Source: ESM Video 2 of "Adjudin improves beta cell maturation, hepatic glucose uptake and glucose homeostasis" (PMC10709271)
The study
The authors test what adjudin, a small molecule picked out in a zebrafish beta cell screen, does to pancreatic beta cells and glucose handling in zebrafish, mice and human liver cell spheroids.

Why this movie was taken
It is the adjudin-treated example; ESM Video 1 is the DMSO control. Live Tg(ins:GCaMP6s);Tg(ins:H2BmCherry);Tg(ins:Flag-NTR) larva, 5 days post-fertilisation. Beta cells were ablated with metronidazole from day 3 to 4, then the larva was kept in 5 µmol/l adjudin from day 4 to 5. Green: GCaMP6s, brighter when calcium rises in beta cells. Red: H2BmCherry, a histone tag marking beta cell nuclei. One confocal focal plane of the islet; about 2 s per frame, 200 cycles per recording. The opening frame is a red-green merge labelled "Adjudin"; the last frame is green only, labelled "25 min" and "KCl". The experiment includes adding 200 mmol/l glucose to the medium; the text does not describe the KCl step. No scale bar is visible in the frames seen.

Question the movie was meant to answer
Does the calcium signal of individual beta cells change during the recording, and if so when and in which cells?

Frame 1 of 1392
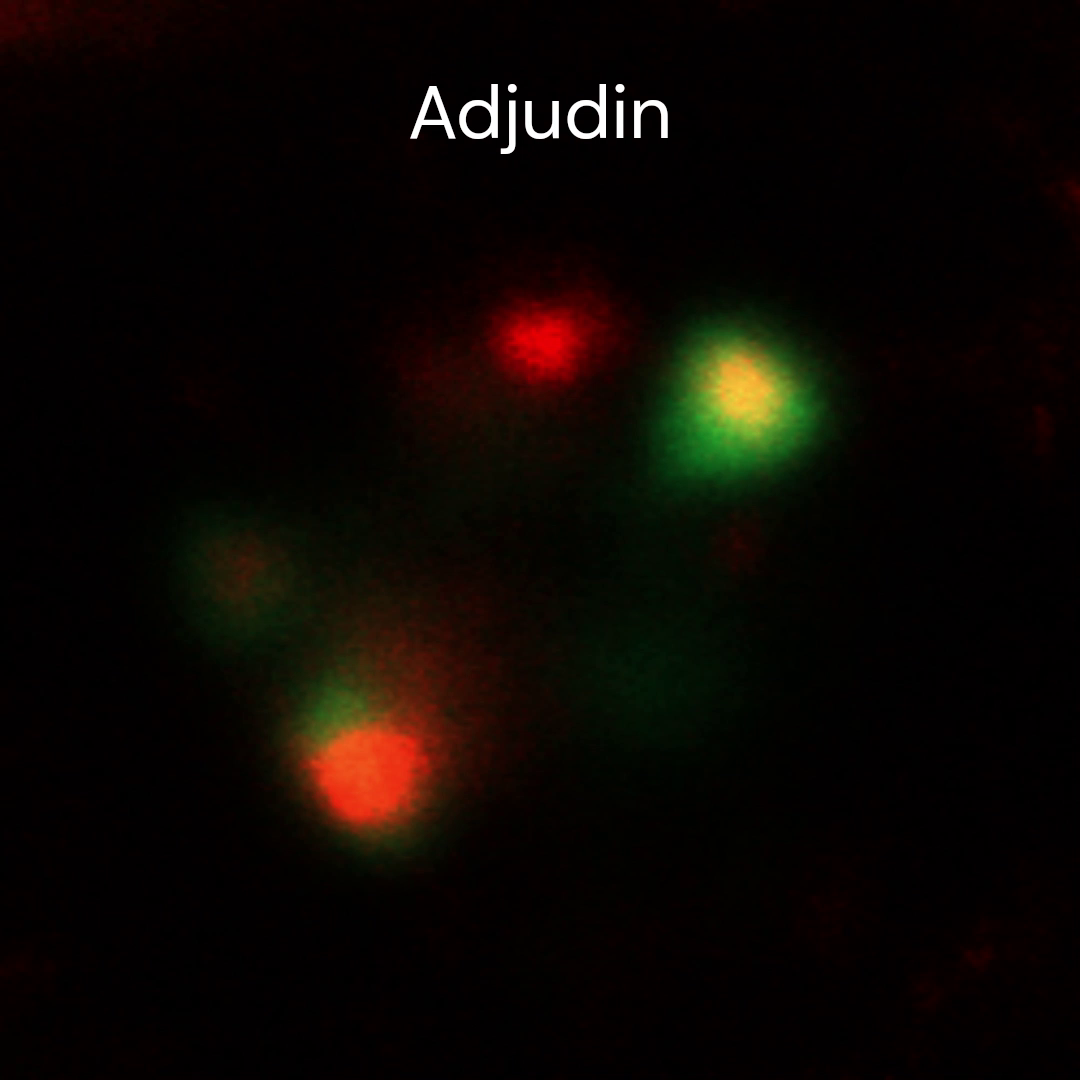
This islet is rebuilding its beta cells: metronidazole, activated by nitroreductase, killed most of them between days 3 and 4, and the larva then spent a day in adjudin. The slice seen here is sparse, with three clear H2BmCherry nuclei and one faint one around a poorly labelled centre. A very dim GCaMP6s patch without a clear nucleus lies across that centre, so further beta cells may sit above or below this single plane. The cells could be survivors or newly formed; H2BmCherry marks both.

In a mature beta cell, glucose metabolism raises ATP, closes K-ATP channels and depolarises the membrane. Calcium then enters through voltage-gated channels and triggers insulin release. GCaMP6s reports that calcium step, so added glucose tests whether each cell can sense sugar. KCl depolarises the membrane directly, bypassing metabolism, so it would test the channels and the sensor.

At this starting point the cells already differ. One has strong GCaMP6s signal throughout its body, its neighbour has a bright nucleus but almost no GCaMP6s, and the cell with the brightest nucleus, across the islet, shows only a modest rim. The faint cell beside that one is dim in both markers, probably partly out of focus. The strong cell may have high resting calcium, be firing, or simply express more sensor; one frame cannot separate these.

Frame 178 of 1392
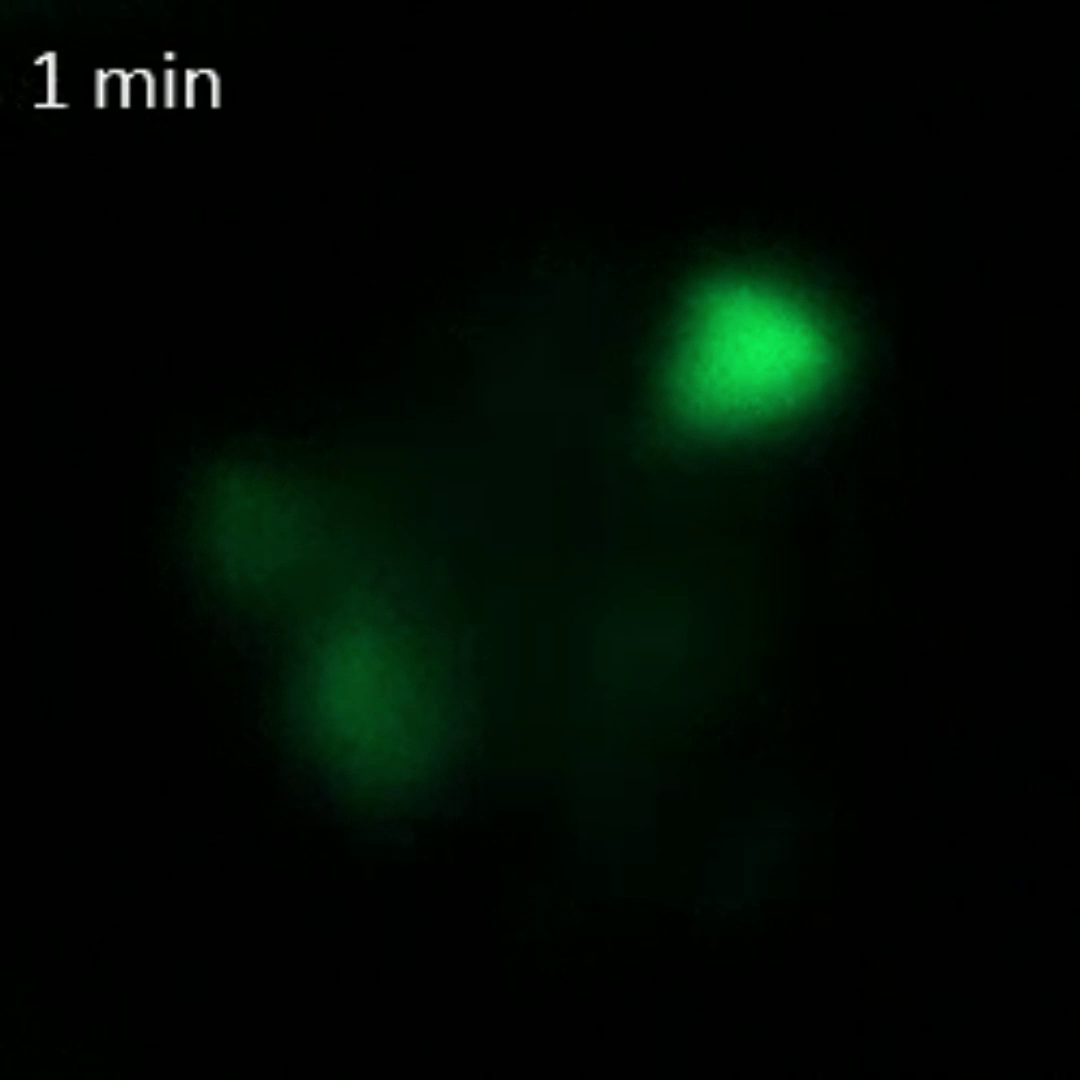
The beta cells keep the same calcium ranking one minute into the recording, and no rise can be claimed yet. The cell with strong GCaMP6s is still by far the brightest, the pair across the islet is weak, and the strong cell's H2BmCherry-positive neighbour stays almost silent. The opening merge was a still, and this view shows GCaMP6s alone, so differences in brightness between them cannot be read as calcium changes.

The persistent ranking fits a stable difference between cells better than one chance spike, although two samples cannot exclude repeated firing. The bright cell probably has raised resting calcium or more sensor. Its silent neighbour could be a resting cell, since GCaMP6s is dim at low calcium, or one with little sensor. It could also be a dying cell, because histone-bound mCherry is long-lived and may outlast cell function. No glucose label is visible, so this is best treated as a provisional baseline.

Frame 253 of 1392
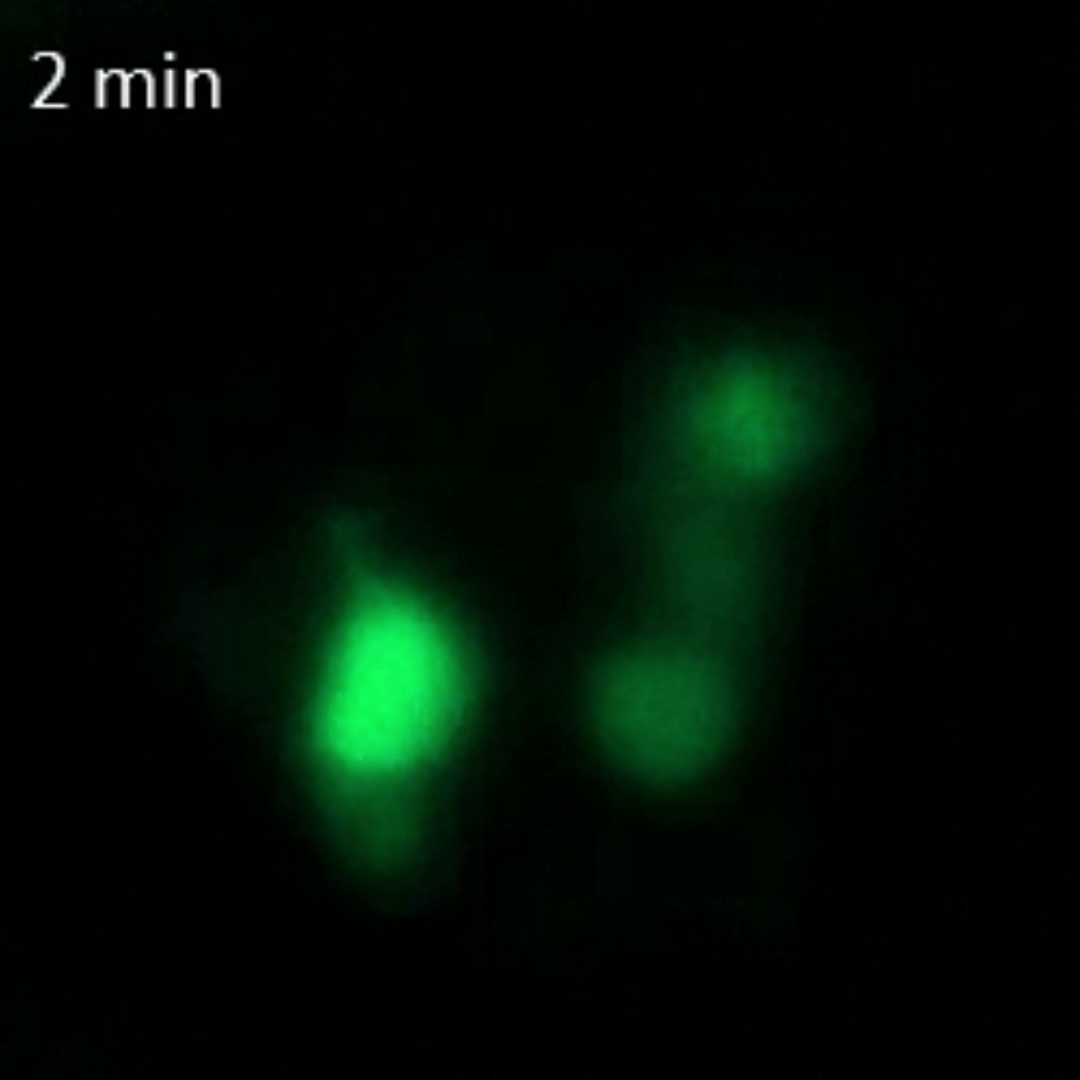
The islet has probably shifted relative to the focal plane, so this reversal in GCaMP6s brightness cannot by itself be called a calcium response. For most of the minute the strong cell and the pair's faint cell hold their signal, while the larger cell of the pair brightens by about a third and then further just before the jump. A climb confined to one cell could be spontaneous calcium entry, although a little drift into its centre would look the same.

Then, between two successive images about 7 s apart, the whole arrangement changes: the strong cell's profile shrinks and dims, the pair's fainter cell nearly vanishes, and a rounded cell and a dim bridge of cytoplasm appear where almost nothing was visible. Cells do not remodel together that fast, whereas a small movement of a live larva, perhaps from its gut, would bring different cell slices into view.

The pair's larger cell keeps brightening after the jump and now outshines the rest. Calcium entry could contribute, but so could continued drift. The earlier ranking therefore held only for that plane, and the baseline must be reset here. No glucose label is visible.

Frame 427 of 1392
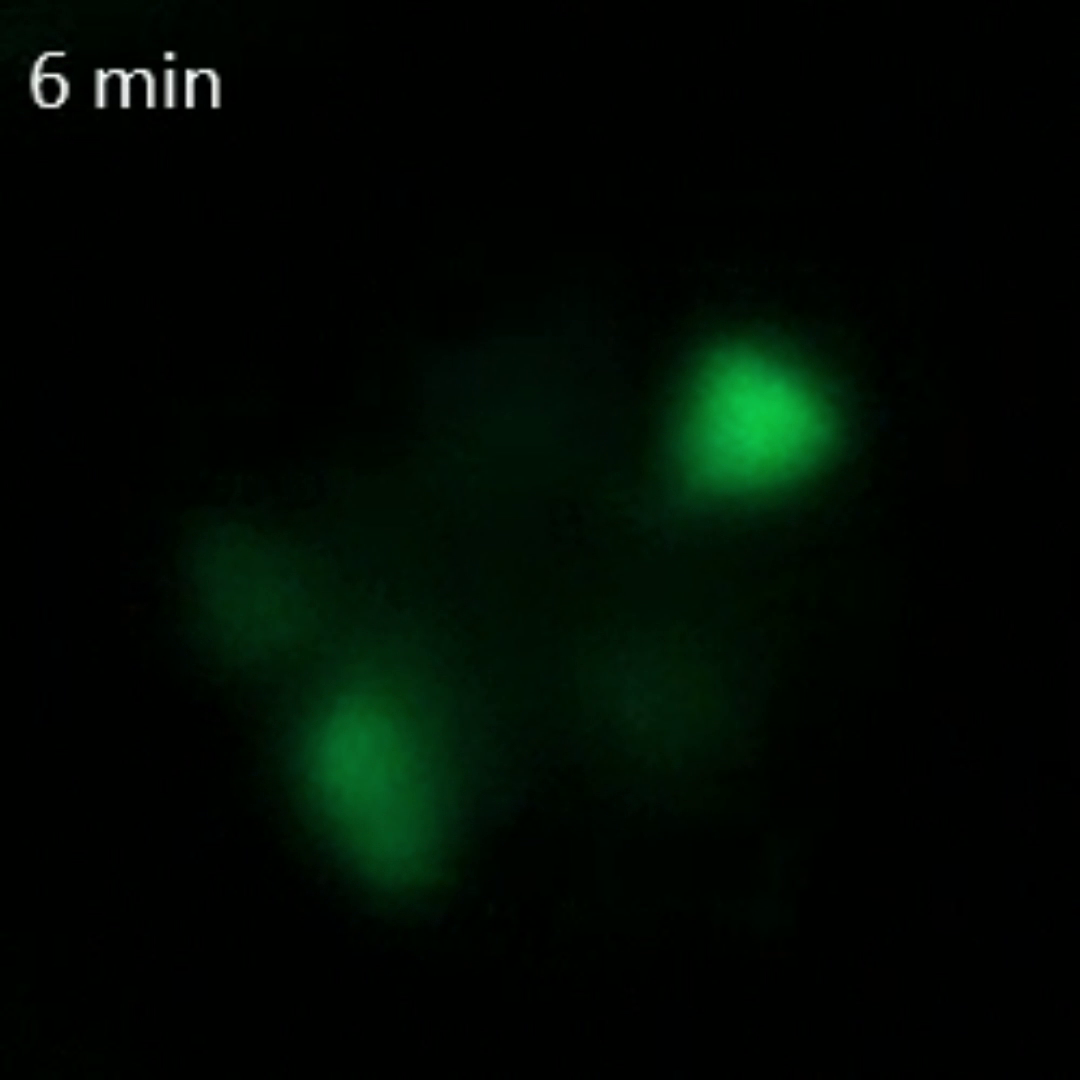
The islet has returned to nearly its earlier focal plane, so the large changes of the last minutes are best explained by tissue movement. By 4 min the originally strong cell regains its broad profile and bright GCaMP6s, the pair's faint cell reappears, and the rounded cell almost vanishes. The change wavers on the way, going partly back, then forward again. Four neighbouring cells switching together and reversing fits a larva shifting in depth; slow movement from gut peristalsis is a known obstacle to in vivo imaging of this islet (PMC6300091).

The intense signal at 2 min lay beside the spot the pair's larger cell now occupies, over a dimmer tail matching that spot, so it may have come from another cell at a different depth.

Once the plane settles, two smaller changes stand out. The pair's larger cell fades by about a third while the strong cell fades by only a tenth or so, and a dim glow at the bridge below the strong cell rises and falls over about a minute although the strong cell stays bright. Falling calcium in one cell and a brief calcium rise in the other are possible, as is residual drift. The old ranking returns, supporting lasting differences in resting calcium or sensor level. No glucose label is visible.

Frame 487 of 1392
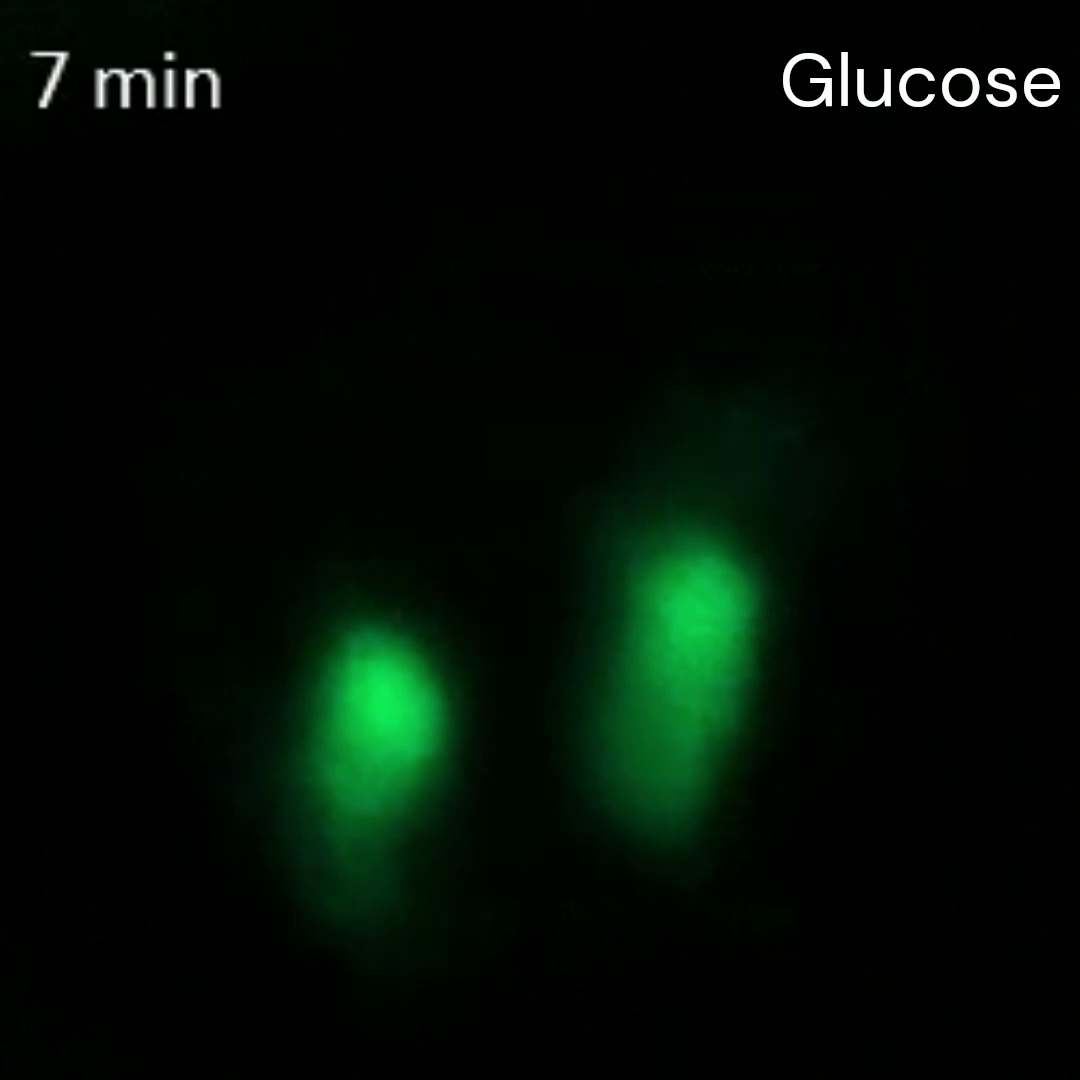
The pair's larger cell brightens before any glucose is marked, and the larva then moves, carrying deeper or shallower beta cells into the focal plane as the Glucose label appears. Over about a minute before the label that cell's GCaMP6s nearly doubles, apart from one momentary dimming of all the cells, while the originally strong cell and the pair's fainter cell end the climb almost unchanged. Spontaneous calcium entry would do this in one cell alone; the rounded cell across from it starts to emerge late in the climb, so the beginning of the depth shift may contribute.

The switch itself then takes two images, about 15 s. By the label, the strong cell has almost vanished, the pair's fainter cell is gone, and an elongated, bright GCaMP6s profile, one cell or two overlapping, occupies the area of the rounded cell and bridge. Beside the pair's larger cell a bright body now sits above a dimmer tail, as at 2 min, supporting a separate cell at another depth.

Glucose in the medium must first reach the islet and be metabolised; in isolated larval islets the response takes a couple of minutes (PMC6300091). Nothing here can yet be called glucose sensing, because this plane lacks a steady pre-glucose baseline.

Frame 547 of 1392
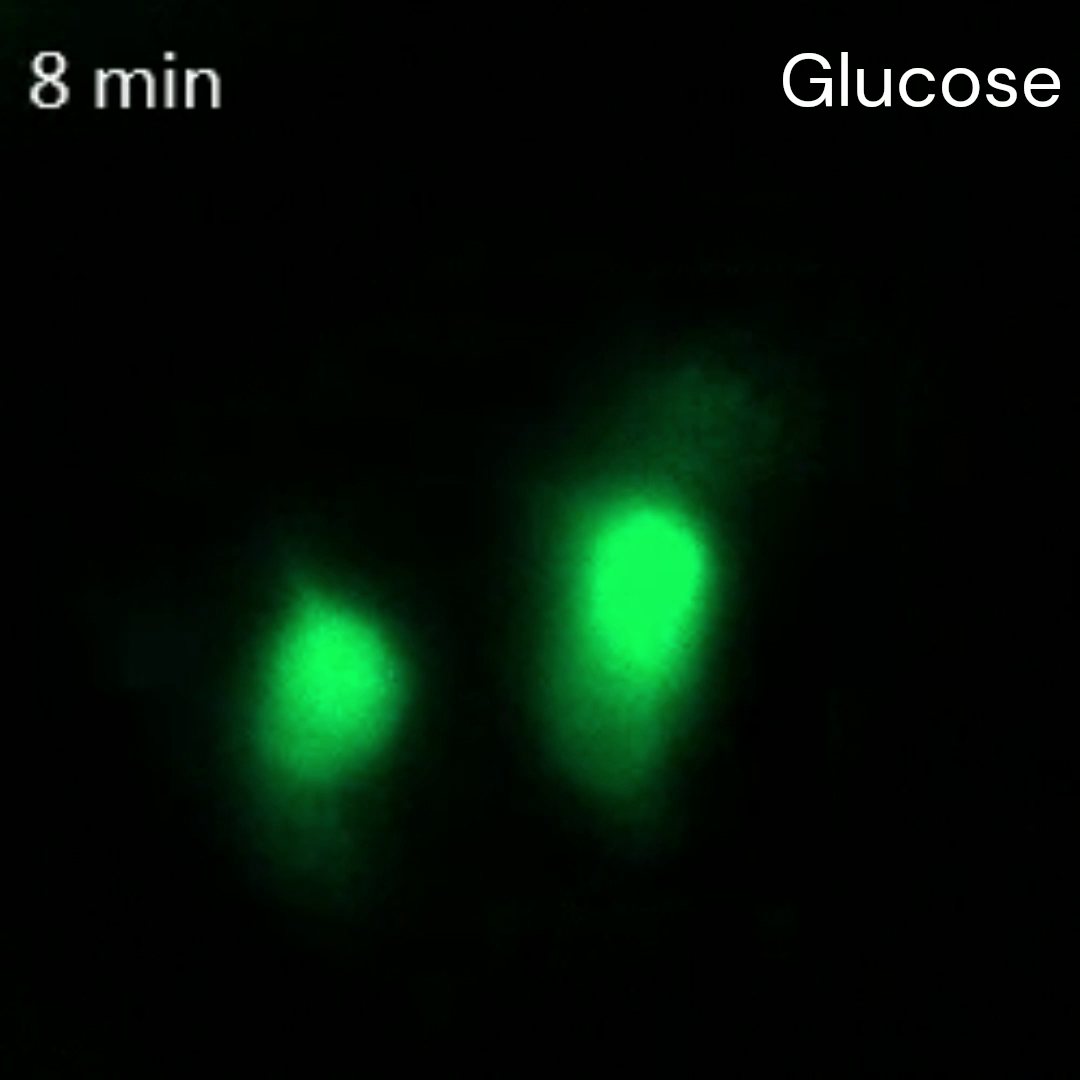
One beta cell, which I will call the responder, now shows the first convincing calcium rise, beginning well within a minute of the Glucose label. The elongated profile first dims and resolves into two bodies, so at least two cells lie there. The upper one then climbs to display saturation over three or four images, roughly 20 s, and stays intense to 8 min.

Movement alone fits poorly. Partway through, the islet returns to a slice it had shown just before and just after the label, judged by the remnant of the originally strong cell and the pair across the islet. In that slice the responder is now about three times brighter than before. Its lower neighbour rises much less, and the cell across the islet brightens and dims with each depth change, which suggests focus.

So sudden a switch would suit depolarisation crossing the threshold for voltage-gated calcium channels. Glucose metabolism is a plausible trigger, but one cell firing alone within a minute of sugar reaching the bath could also be spontaneous or osmotic. The display is saturated, hiding the peak.

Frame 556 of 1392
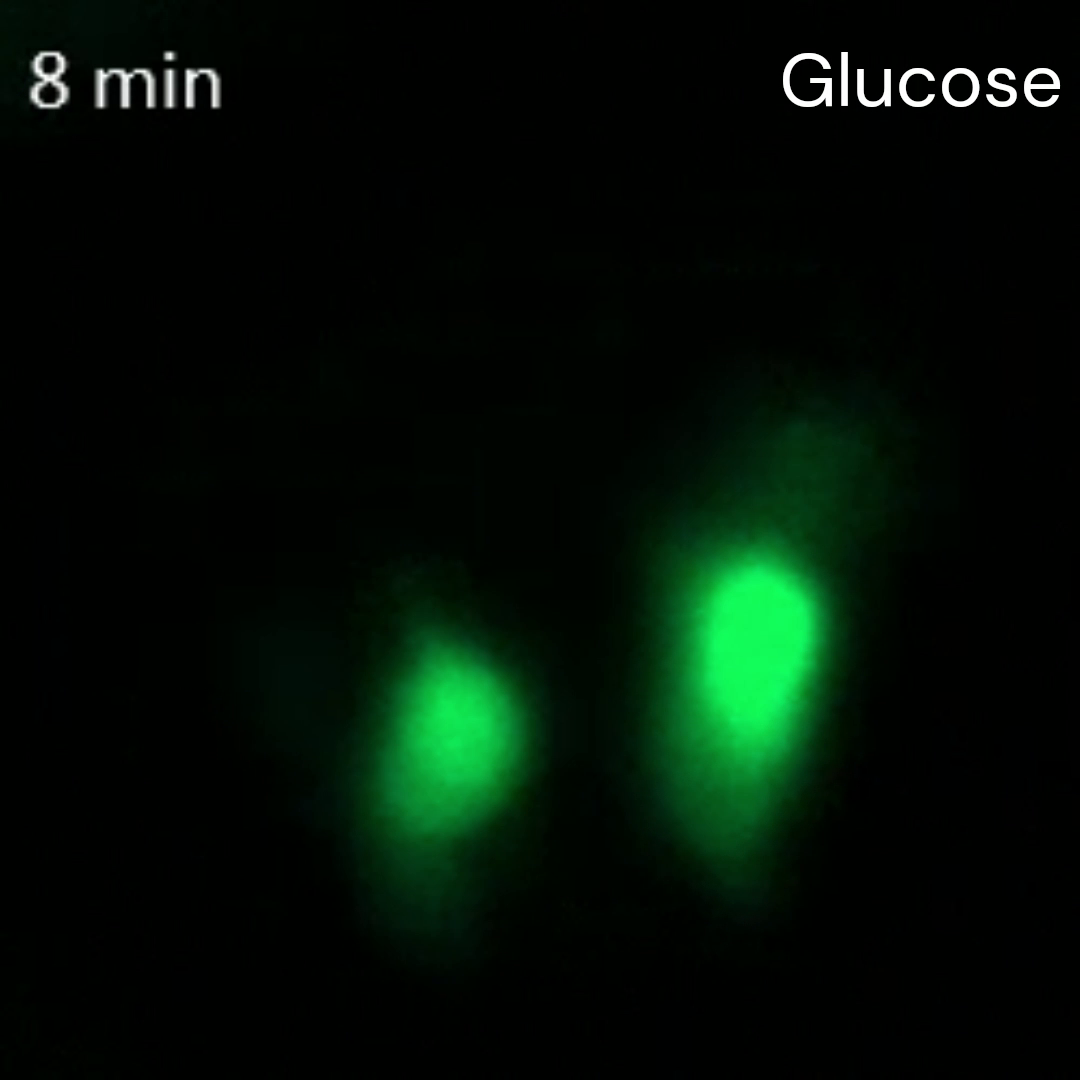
The responding beta cell keeps its high calcium while the whole islet slides sideways over a few seconds. All visible cells move together and keep almost the same spacing, so this is the larva shifting, or the field being re-centred, rather than cells migrating. Because the responder stays intense through the move and its lower neighbour stays dim, a calcium rise in that one cell remains the better explanation than a lucky focal plane.

Sustained entry through voltage-gated channels, with too little clearance into the endoplasmic reticulum or out of the cell to offset it, would hold GCaMP6s bright like this. Display saturation could still hide fast oscillations on top.

The cell across the islet dims modestly with the move, after its slight brightening just before. A small change in depth explains both more simply than a brief calcium rise and fall. No other cell joins the response.

